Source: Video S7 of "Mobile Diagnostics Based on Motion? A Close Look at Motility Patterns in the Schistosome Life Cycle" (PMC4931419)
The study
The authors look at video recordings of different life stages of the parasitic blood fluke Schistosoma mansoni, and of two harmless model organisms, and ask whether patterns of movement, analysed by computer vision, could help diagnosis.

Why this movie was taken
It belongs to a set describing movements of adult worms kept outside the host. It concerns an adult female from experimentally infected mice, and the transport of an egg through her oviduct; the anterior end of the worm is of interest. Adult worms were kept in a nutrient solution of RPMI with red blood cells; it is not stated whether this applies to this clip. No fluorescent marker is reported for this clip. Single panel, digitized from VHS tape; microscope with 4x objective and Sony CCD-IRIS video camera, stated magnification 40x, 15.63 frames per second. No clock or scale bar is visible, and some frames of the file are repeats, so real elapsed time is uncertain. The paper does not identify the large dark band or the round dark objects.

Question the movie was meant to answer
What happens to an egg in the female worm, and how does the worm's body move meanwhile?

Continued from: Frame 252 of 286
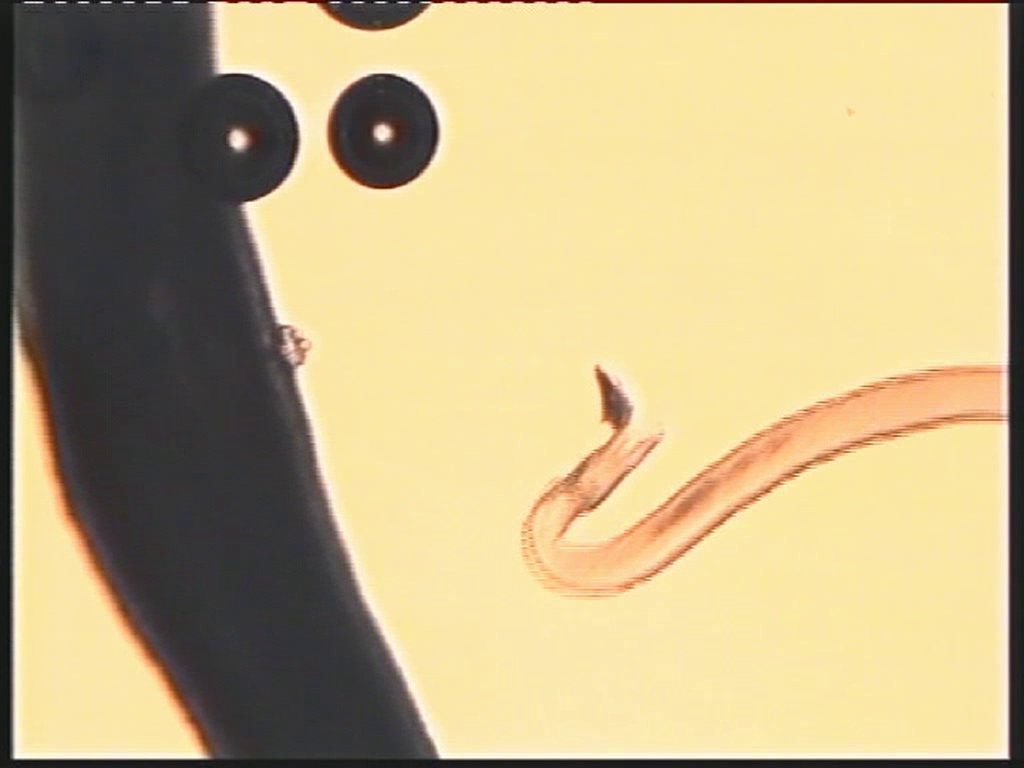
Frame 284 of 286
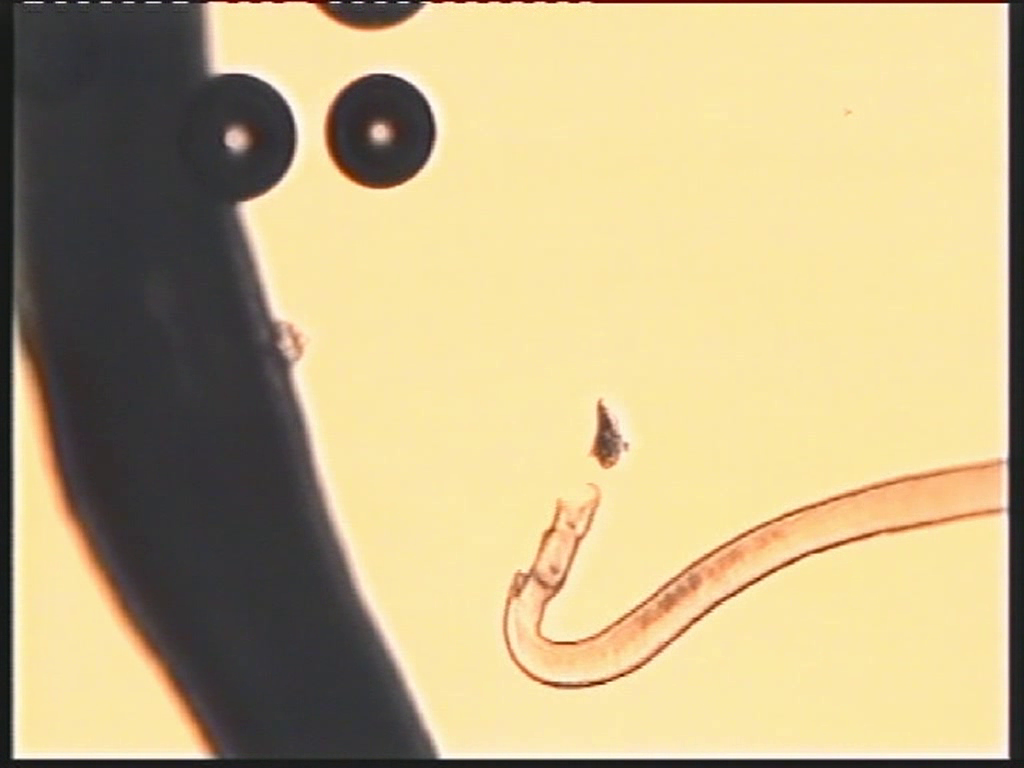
The female has released the egg: early in this interval a clear gap opens between it and her oral end, the last place where the two could still have been in contact. The egg first drifts a little way after her, probably in the fluid she drags along, then stops while she keeps moving, so nothing on her holds it. It is tapered at one end and has a small projection near the broader end, as expected of the *S. mansoni* lateral spine, though adhering debris is possible.

Her withdrawal is quick at first, then slow. The bend moves farther from the egg while the oral end stays almost in place, so her forebody lengthens slightly and slims, consistent with longitudinal muscle relaxing after the earlier contraction. The hook persists, with the ventral sucker on its outer side, supporting a dorsal bend. Dark granules remain behind the bend, but no second egg is evident. Hind-body shifts may contribute to her movement.

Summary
An adult female *Schistosoma mansoni* makes shelled eggs internally, moves them forward through a duct, and lays them at a pore just behind the ventral sucker. Duct muscle probably supplies the push, while body-wall muscle bends and shortens her. At the nominal frame rate the movie lasts about 18 s, though a third of its frames are repeats, so real time is uncertain.

At frame 1 one egg lies about five of its own lengths behind the ventral sucker. Up to about frame 46 (3 s) it only rides with her bending body. It then begins to close on the sucker (frames 50–60) and advances steadily, at roughly one egg length per nominal second, until its narrow front end lies just behind the sucker at frames 120–124 (8 s). There it makes little further progress through frame 144 (9 s). Her forebody then curls dorsally, the egg's tip is outside by about frame 178 (11.5 s), and nearly all of it by about frame 190 (12 s), as her forebody becomes short and wrinkled. She then withdraws; the egg parts from the sucker region by about frame 246 (16 s) and from her oral end by frame 254, and lies free and still from about frame 263.

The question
The movie answers partly. The egg's fate is clear: it begins inside the female (frame 1), reaches the region behind the ventral sucker (frames 120 and 137), emerges narrow end first (frames 173–190), and ends separate from her (frame 284). Blur and overlap hide its actual passage through the pore. Its advance is not just body movement: the egg-to-sucker distance collapses while the forebody keeps its width or slims, and the sucker-to-tip length does not shrink. Her body first bends and swings, partly because the preparation is moved or because of the dark band, which shifts on its own and might be another worm. It then hooks and shortens convincingly by her own muscles around laying, and finally pulls away. Rings of circular muscle are known around eggs in the uterus during expulsion (PMC3542114), but no travelling squeeze is resolved here, so the movie shows that body contraction accompanies expulsion, not that it causes it.

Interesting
1. The egg slows sharply behind the ventral sucker (frames 124–144) before emerging. A closed pore or sphincter-like muscle could hold it until a laying signal. I am fairly sure of the pause, but not of its cause. High-speed imaging of many layings, with labelled muscle and nerves, would test this.

2. Expulsion coincides with a dorsal hook and forebody shortening (frames 150–216), while the body behind first slims and then thickens by about a tenth. This could raise internal pressure and stretch the pore open as one laying programme. The coincidence is fairly firm for this egg, but a single event may be chance. Comparing posture with and without laying, then blocking body-wall muscle, would help.

3. The emerged egg stays by its blunt end near the ventral sucker for some 50 frames before she withdraws and it comes free (frames 190–254). Sticky secretion, sucker contact or the pore could hold it, and withdrawal might help detach it. Retention is likely, its mechanism speculative. Sharper side views and adhesion tests on freshly laid eggs could separate these.

